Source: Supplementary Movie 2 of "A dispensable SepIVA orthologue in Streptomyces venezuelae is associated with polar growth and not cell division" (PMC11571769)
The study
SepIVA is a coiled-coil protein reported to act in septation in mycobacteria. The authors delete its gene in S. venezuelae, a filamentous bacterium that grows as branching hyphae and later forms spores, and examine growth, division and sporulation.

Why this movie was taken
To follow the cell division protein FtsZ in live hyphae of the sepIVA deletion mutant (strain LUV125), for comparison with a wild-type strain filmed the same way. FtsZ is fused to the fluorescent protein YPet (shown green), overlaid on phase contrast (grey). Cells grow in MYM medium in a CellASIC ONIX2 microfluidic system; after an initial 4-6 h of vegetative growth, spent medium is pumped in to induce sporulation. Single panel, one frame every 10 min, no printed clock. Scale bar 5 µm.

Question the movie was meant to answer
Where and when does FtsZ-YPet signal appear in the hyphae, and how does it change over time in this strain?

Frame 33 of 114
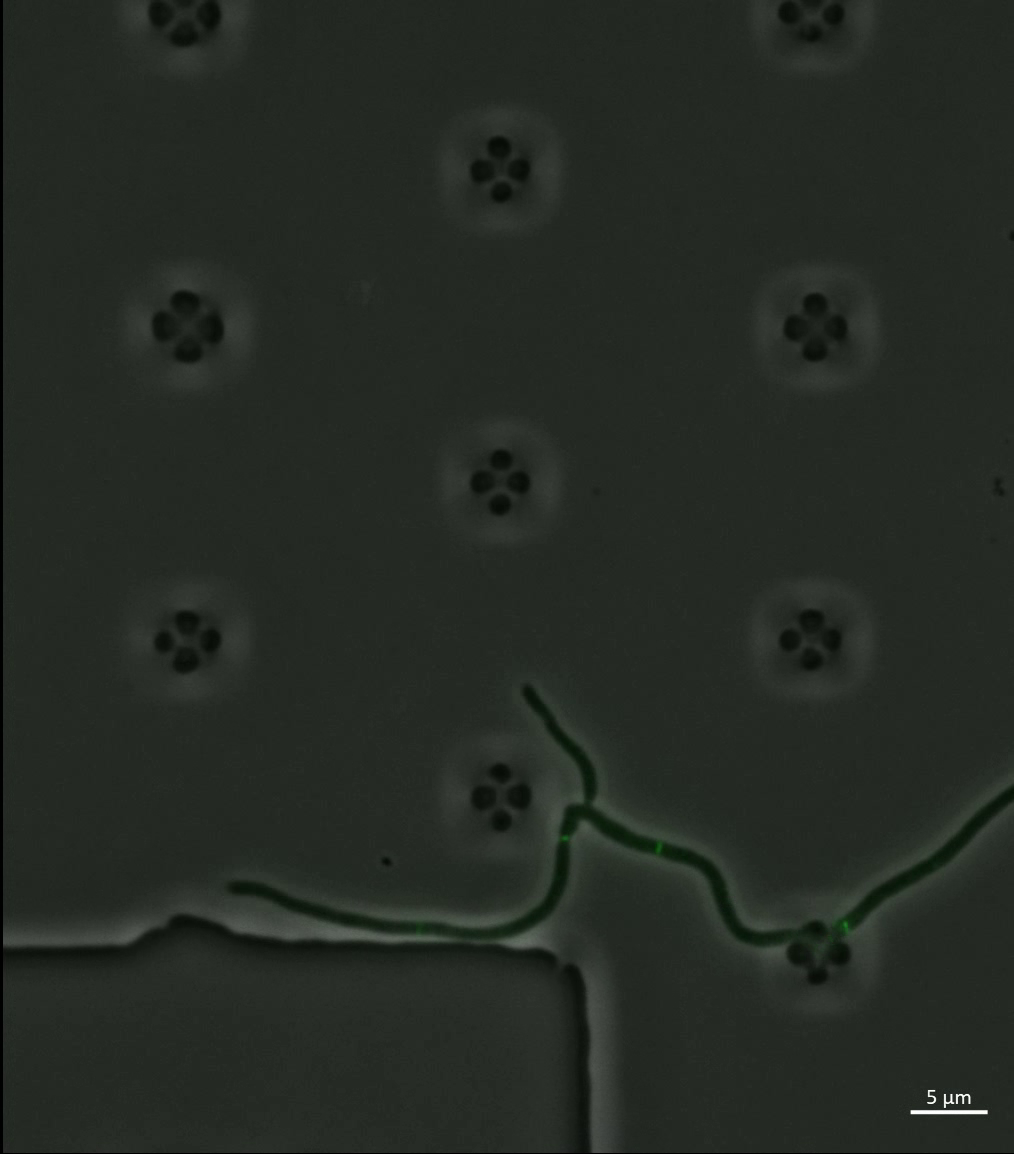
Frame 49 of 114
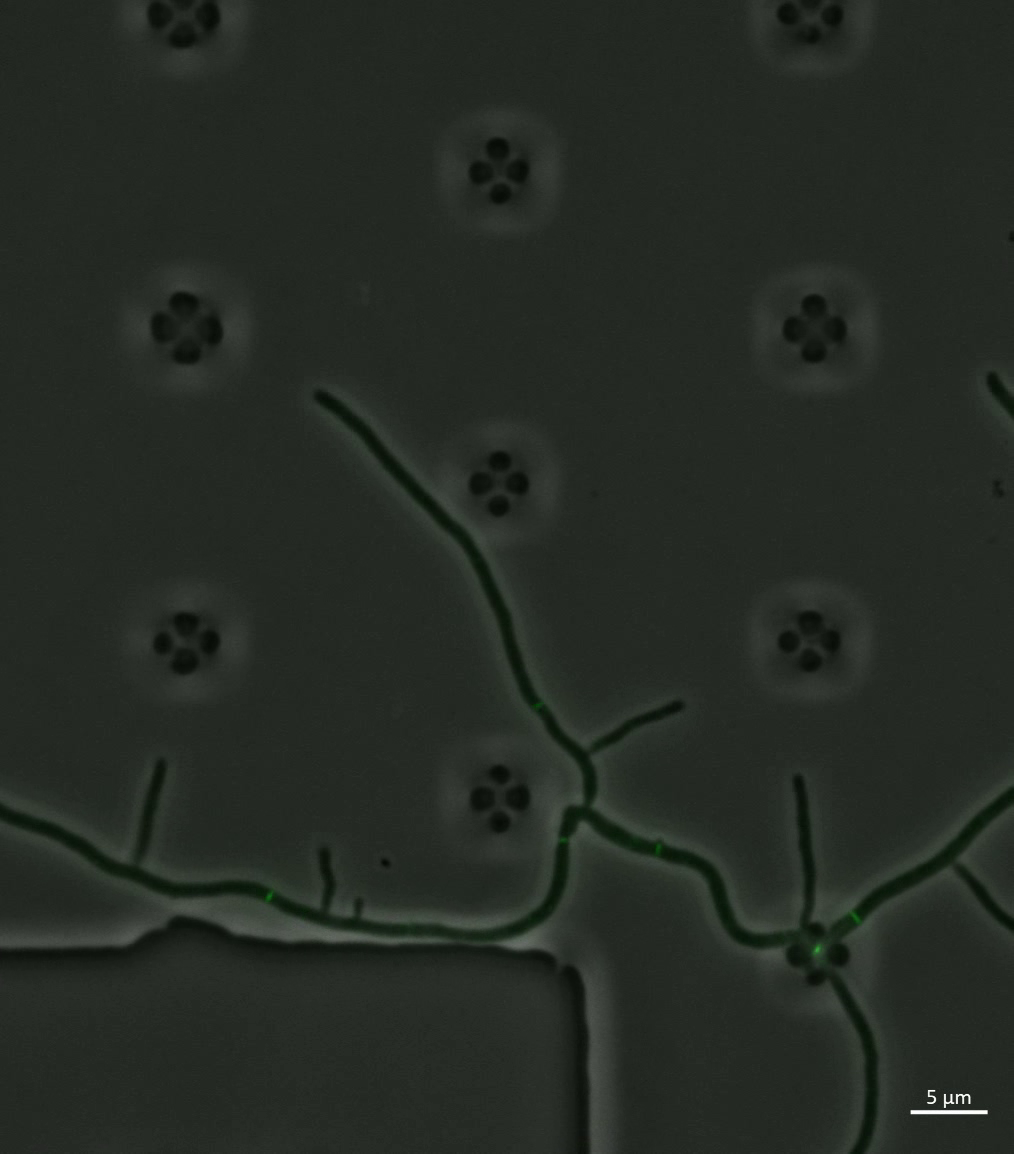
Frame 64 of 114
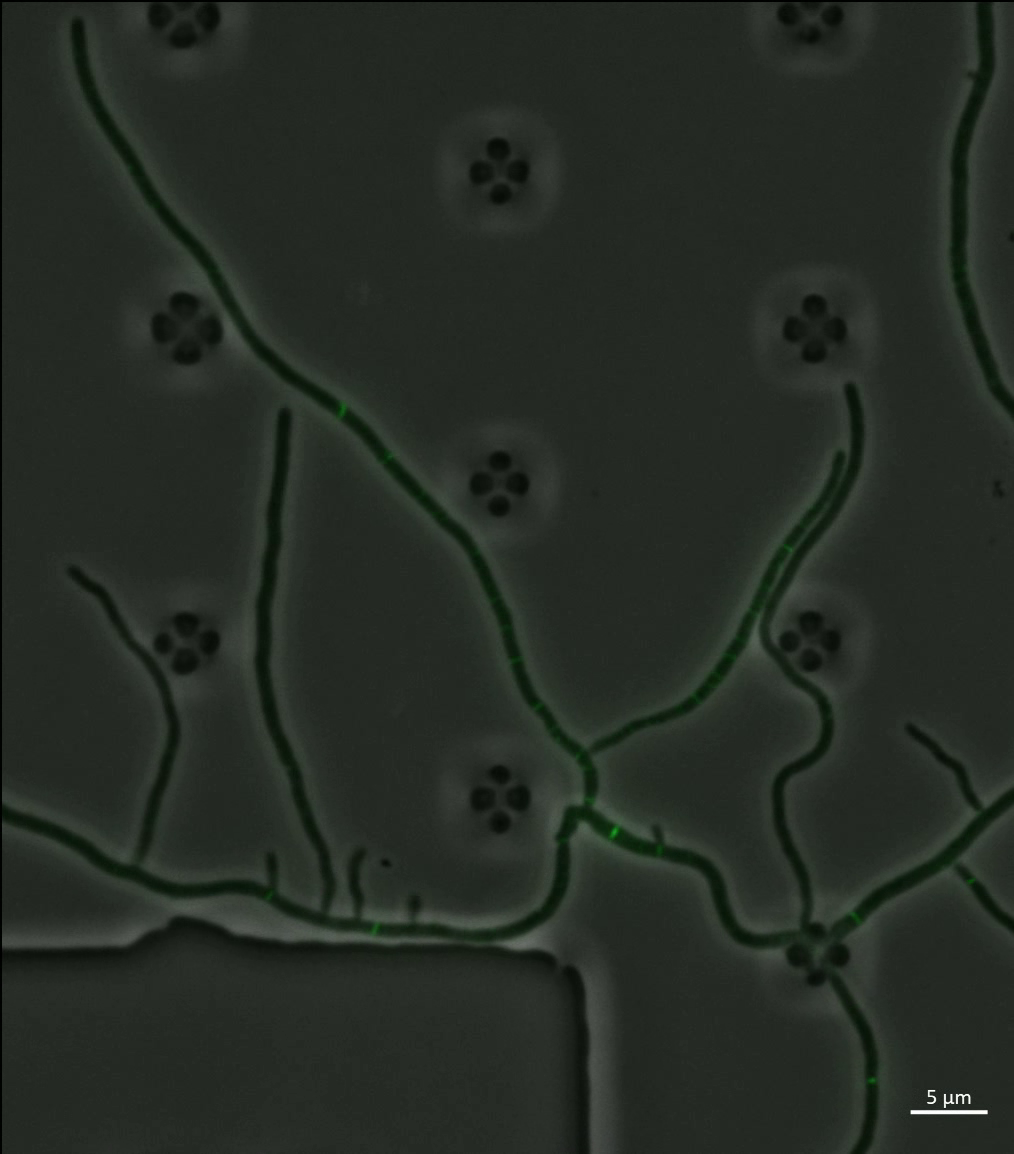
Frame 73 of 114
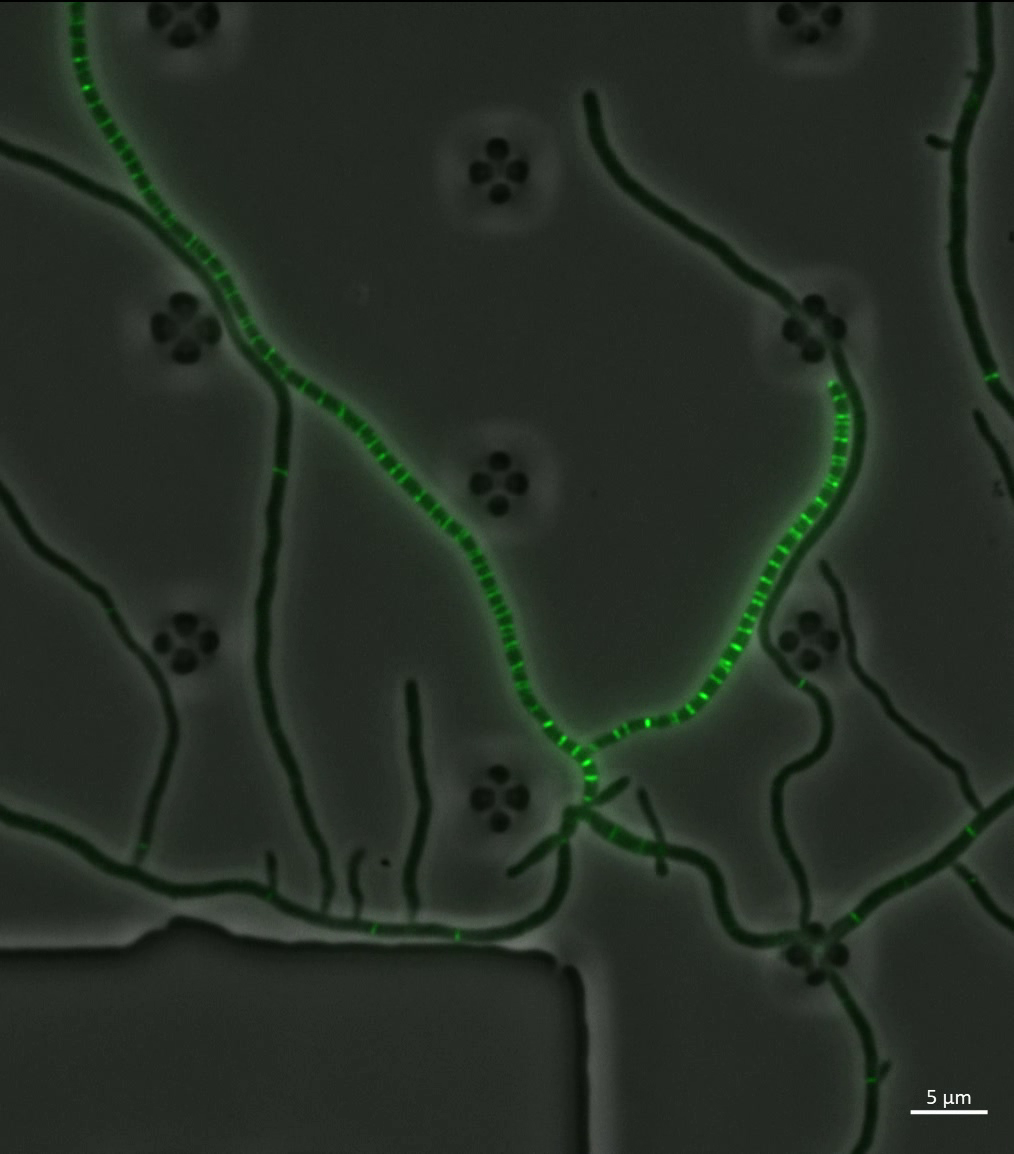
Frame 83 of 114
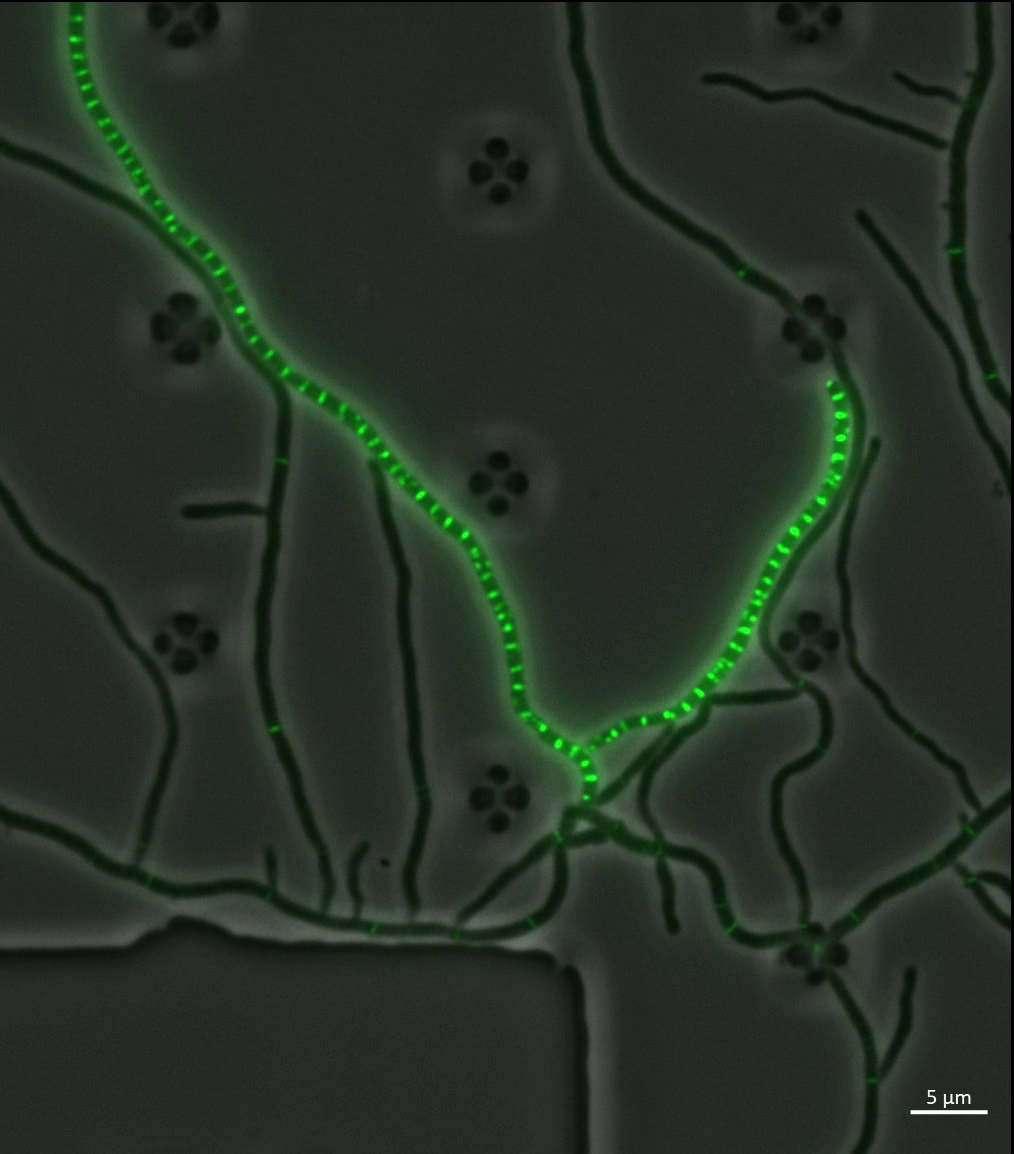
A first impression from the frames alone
Ladder runs past isolated rings already standing inside the sporulating branch, but stops at the basal ring. Seen: from about frame 46 to 64 an isolated FtsZ ring holds position on the first branch just beyond the side-branch junction. A second ring settles farther along by about frames 59-64. Ladders then form on both sides of these sites and in the side branch, but stop at the ring at the branch base. Inference: this complicates the idea that each closed compartment commits alone. Either the internal rings never closed a septum, or the commitment signal passes some cross-walls and not others, or separate compartments committed together. Established: vegetative cross-walls in Streptomyces can be permeable, and not every ring need complete a septum.

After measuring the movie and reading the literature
Spore ladder forms across an older division ring
In one sporulating bacterial branch, and once more in a second movie, a ladder of division rings formed on both sides of a ring that had already been standing still, while other standing rings marked where the ladder ended; whether the crossed rings had closed off the cell is not known.

When Streptomyces sporulates, many FtsZ rings appear together as a ladder. In the wild type this is described as happening in the tip compartment of a hypha. The first reader noticed a ladder forming past isolated rings already standing in the branch.

What cannot be settled comes first: nothing in these files shows whether the crossed rings had closed a septum. That needs a membrane or wall dye, or photobleaching across the ring. Phase contrast at the ring was uninformative.

The core observation holds. The inner ring R1 arrives between frames 43 and 45 and stays within a few pixels through frame 67, about nine distinct time points before the ladder. The file shows each image twice, so 114 frames are about 57 time points. Rungs then form on both sides of R1 and in the side branch, and no ladder forms past the basal ring, which became fixed later, at frame 53, after a transient at 39. The midway ring is weaker evidence: its signal shifts about 12 µm before settling as the ladder starts.

In the second FtsZ movie, a ring fixed at the top of an arch is flanked by two branches that form ladders with the same median timing, and the ladder ends at two older rings. Altogether 2 of 5 standing rings were crossed and 3 were ends, from one sporulating system per movie.

The simplest reading is that the crossed rings were unfinished septa or leaky cross-walls. Leaky cross-walls are documented in a related species, and diffuse FtsZ rose equally on both sides of the arch ring until frame 61. Later the two sides diverged, when rungs lay in the boxes.

Other results count against a simple shared cytoplasm. Rungs matured at frame 71.8, 73.8 and 76.1 in successive segments, stepwise rather than graded (AIC 37.0 against 43.2), which would suit separate compartments. But each step is about one time point, nine of 703 other break pairs fit better, and side-branch rungs scatter across the whole range. R1 brightened irregularly, and the basal ring brightened too. The parent segment just past the basal ring also raised its FtsZ, from 15 to 28, without building a ladder. So 'stops at the basal ring' is true of the ladder, not wholly of the FtsZ rise.

The source paper reports moving-then-fixed rings and ladders in both strains; I found nothing there on rings standing inside a ladder. File order and captions disagree, so no mutant effect can be claimed. This is a real sighting of an expected kind, not evidence that several closed compartments commit together.

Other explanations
1. R1 was a closed septum and neighbouring compartments committed nearly together (about 20%). For: step of 2.0±0.9 file frames at R1; separate FtsZ rise in the parent segment. Against: break position not pinned to R1, step close to the sampling limit, no offset between the MOESM1 branches.
2. A smooth base-to-tip maturation gradient unrelated to rings (about 15%; it could coexist with leakiness). For: trend of 0.47 frame per 100 px; uncertain break positions. Against: near-zero slopes within segments (0.10, 0.16, -0.10); AIC worse by 6.
3. Older rings close and bound the ladder, younger ones do not (about 8%). For: fits all 3 rings in MOESM1, and the basal site here had a transient ring at frame 39. Against: R1 was continuously fixed before the basal ring.
4. Drift, display or duplicate-frame artefact (<2%): about 3 px drift was registered out; duplicates change only the clock.

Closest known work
Nearest: PMC8748795 (SepX; opened). Wild-type Z-ladders form nearly synchronously in the tip compartment and spread through the mycelium when cross-walls are absent. Same: septa limit ladders. Left as new: a pre-existing stationary ring inside the ladder field, 2 rings in 2 movies.
PMC7968930 (SepH; passages read): tip-compartment ladders; cross-walls often at branch points; ladders in unsegmented branching compartments of the mutant. Differs: no standing ring crossed.
PMC4909990 (cross-membranes; passages read): many wall-containing cross-membranes pass GFP, in S. coelicolor. Differs: not sporulation, not Z-rings.
PMC4852455 (ParA/ParB; passages read): timing of extension arrest and Z-rings; no such case seen.
PMC11481543 (CglA; passages read): ladders in wild type and mutant; no such case seen.
PMC4990651: search result only.

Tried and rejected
Phase notch at R1/R2: uninformative, control scatter 4-5 grey levels. Phase width along the branch: failed near posts and neighbouring hyphae. Diffuse-level step across R1: confounded by thickness and glow at the junction. Ring age as the only rule: fits MOESM1, doubtful here. R2 as a long-standing ring: rejected by the kymograph. A clean outside measurement at the left MOESM1 end ring: spoiled by another ring.

